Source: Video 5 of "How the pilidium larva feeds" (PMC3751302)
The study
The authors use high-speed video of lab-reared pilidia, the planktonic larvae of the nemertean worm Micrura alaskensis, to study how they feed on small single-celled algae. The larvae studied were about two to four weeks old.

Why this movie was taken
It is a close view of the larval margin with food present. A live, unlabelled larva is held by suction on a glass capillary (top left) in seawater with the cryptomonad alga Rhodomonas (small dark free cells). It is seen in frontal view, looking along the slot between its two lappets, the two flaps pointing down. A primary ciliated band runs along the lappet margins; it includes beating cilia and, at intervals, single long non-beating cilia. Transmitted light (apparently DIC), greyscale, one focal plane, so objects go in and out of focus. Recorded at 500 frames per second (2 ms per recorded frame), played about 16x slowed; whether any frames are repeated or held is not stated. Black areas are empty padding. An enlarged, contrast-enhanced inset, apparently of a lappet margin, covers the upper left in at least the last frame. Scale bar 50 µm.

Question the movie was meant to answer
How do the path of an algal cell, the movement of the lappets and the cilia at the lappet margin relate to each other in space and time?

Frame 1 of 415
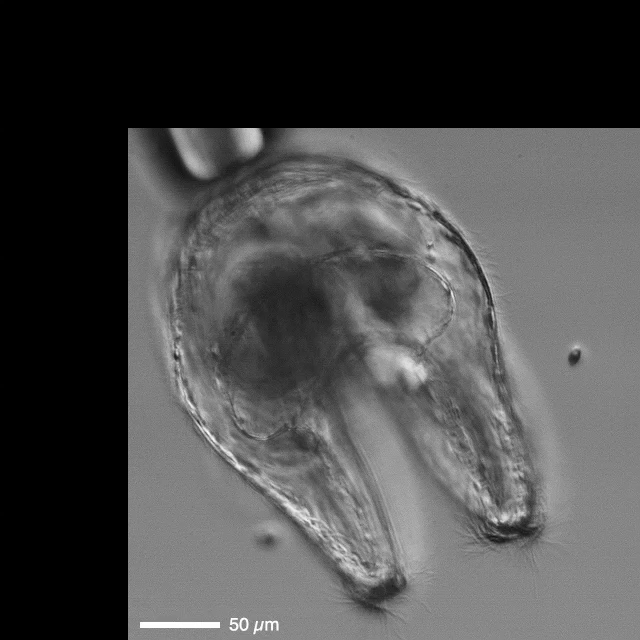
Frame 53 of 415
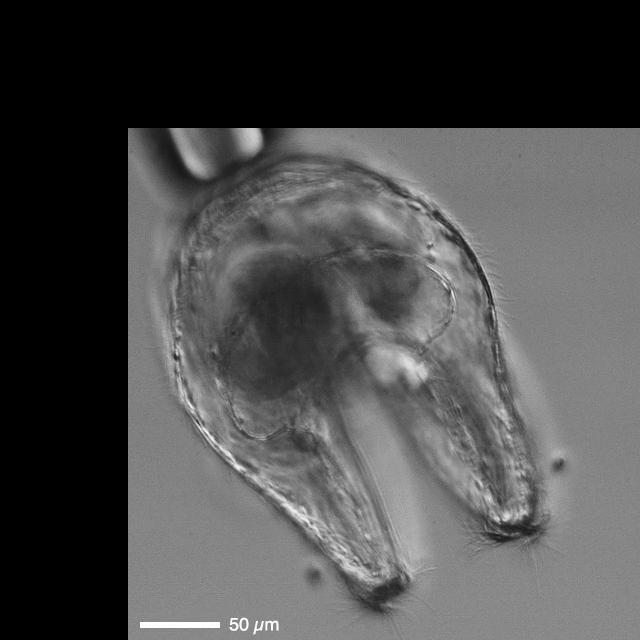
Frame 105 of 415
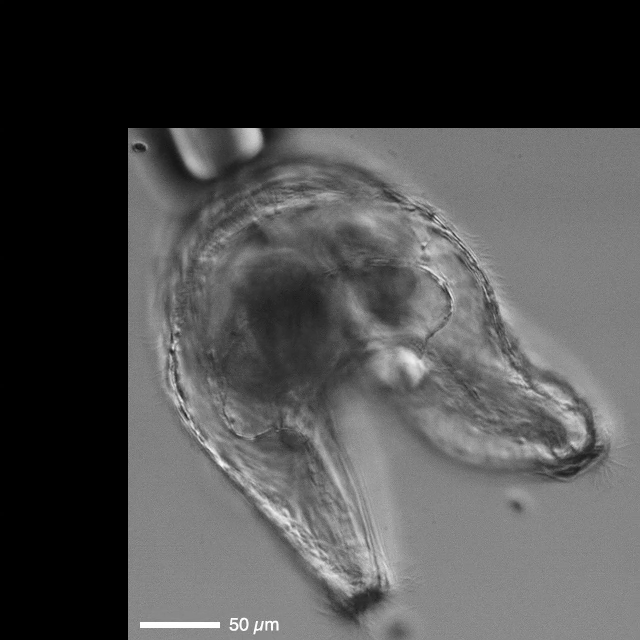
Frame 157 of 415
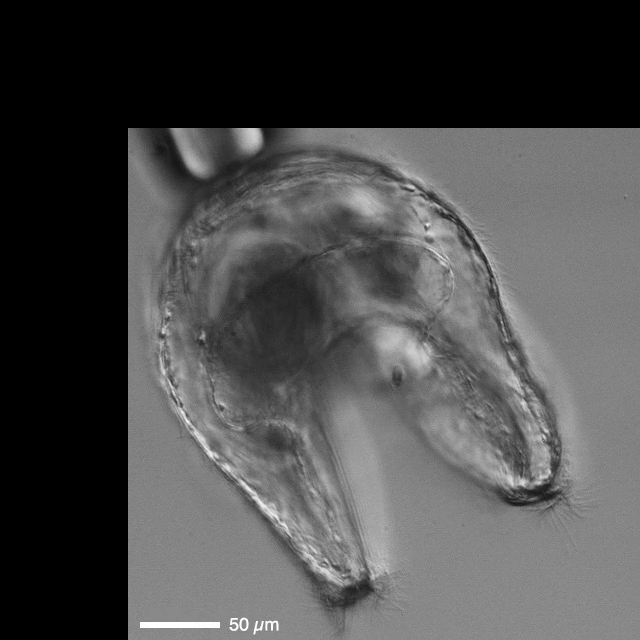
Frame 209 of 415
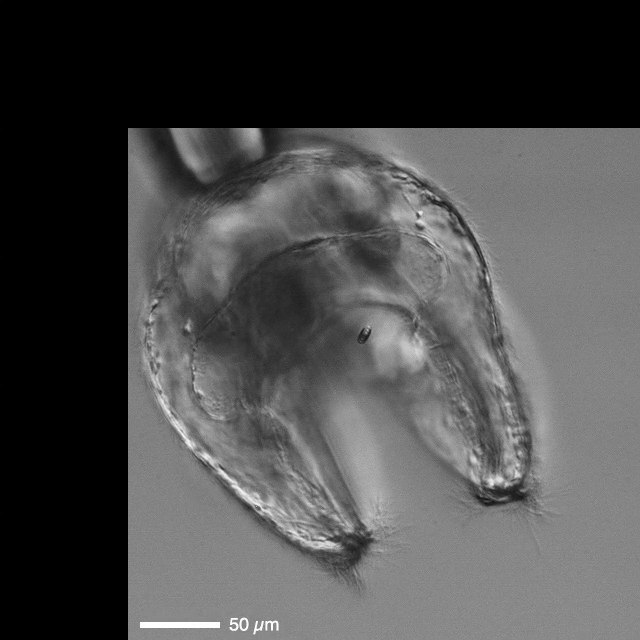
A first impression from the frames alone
The alga almost stops at the lappet tip before the lappet moves. Rhodomonas speeds round the tip, then slows to near rest in projection for several milliseconds to tens of milliseconds while the lappet is still motionless. Suction from the flare cannot cause this braking. Outer-flank cilia show no arrest. The cell may enter a stagnation zone where the outer stream separates from the margin, be stopped by cilia outside the focal plane, or move in depth. A pause next to a margin that then folds could be the detection step itself.

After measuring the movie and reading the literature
Alga slows past the flap before capture
An alga swept round the tip of a larval flap slows to about a third of its peak speed before the flap bends, without fully stopping, and the authors already describe and plot this pause.

Pilidium larvae sweep algae along the outside of two flaps (lappets) and suddenly bend a flap to suck a passing alga inside. The question was whether the alga stops beyond the tip before the bend, and whether that is the moment of detection. The cause cannot be settled here: there are no tracers, no depth tracks and no visible contact with a cilium.

The braking is real. The alga drifts beside the lappet at about 0.5-0.75 mm/s, is thrown round the tip at up to 1.75 mm/s and slows to about 0.5 mm/s. The lappet first moves at frames 93-94, so its suction cannot explain this. But the alga does not stop: frame by frame it still covers 0.4-0.6 mm/s up to the bend, close to its earlier drift. Focus changes too, so part may be motion in depth. The enlarged view is a replay.

Across movies, 3 of 4 tracked algae, in three bend events, brake before the lappet moves; none shows a sustained standstill first. In S8 one alga brakes while staying sharp, so depth motion is not required, and the leading alga of a pair brakes too. The trailing alga goes against the rule: it holds 1.0 mm/s until the bend begins, then drops.

Do algae slow without triggering a bend? S4 gives only a coarse answer. Of 12 automatically linked tracks within about 50 µm of a tip, 4 fall from about 0.8-1.0 to about 0.5 mm/s and 8 do not. The 32 ms windows could hide a short pause, and lappet state was not controlled. A second alga in the main movie slows as well, but is cut by the frame edge.

My leading explanation, at 0.5, is inferred: algae slow on leaving the fast ciliary layer, and suction turns them back. Contact with an unseen non-beating cilium stays a serious rival at 0.3, partly because most S4 passes do not brake.

The authors did not miss this. They describe the pause, plot it for this very movie in Figure 4D-E at about 20 ms, count at least eight recordings, warn that the alga was up to 10 µm out of focus, and use it to propose the non-beating cilia as sensors. Their 0.63 and 1.7 mm/s match my speeds. Figures 1, 2 and 5 do not plot it. They also report that beads are taken reluctantly and tracers avoided, which complicates the first reader's bead test. The finding is partly confirmed and already published; the untriggered comparison remains open.

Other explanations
1. Contact with a non-beating cilium slows the alga and triggers the bend (near the authors' reading), 0.3. For: right place, bend within milliseconds, authors count at least eight recordings; most S4 passes do not brake. Against: smooth deceleration over 16-30 ms; the visible cilium lies out of the alga's plane. Contact was not seen. 
2. Depth motion alone, 0.1. For: defocus at f85-92. Against: S8 pass 1 brakes in steady focus. It may add to the slowing in the main movie. 
3. Suction causes the braking: rejected for f77-92 (tip still); accepted as the likely cause of the reversal at f93-94, and of the drop of the trailing S8 alga at f199. 
4. Repeated frames or tracking error: rejected as sole cause, since speeds match the published 0.63 and 1.7 mm/s. Centroid jitter remains: single S8 pass 1 steps of 0.28-0.29 mm/s at f44 and f48 could be brief near-stops or noise. 
5. The alga's own swimming, 0.1: not testable here.

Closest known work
PMC3751302 (source, opened) is the nearest: same movie, same pause, already plotted. What is left as new is small: at frame resolution the alga keeps about 0.4-0.6 mm/s rather than standing still, and there is no untriggered comparison. 
PMC3483301 (copepod nauplii, passages read): feeding-current nauplii respond only when prey touches the setae, sometimes after a lag; different animal, no braking outside a ciliary band in what I read. 
PMC7017327 (review, passages read): cites the source for lappet capture; no pause analysis in those passages. 
PMC4017827 (pilidium growth, passages read): nothing on prey slowing. 
PMC6294549 (abstract only): Platynereis collar receptor neurons sense water motion.

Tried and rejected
A first scale estimate (138 px) included label text; corrected to 80 px. A check lost S8 pass 1 onto cilia; redone in checks. Background tracking lost the second main-movie alga at the frame edge. Tip registration wraps at large shifts, so only onsets are used. The S4 'C' capture was not recovered. Defocus could not be converted to micrometres. Ciliary arrest and cilium contact were not measured. My earlier statement that S4 passes generally support passive slowing was narrowed after a check.

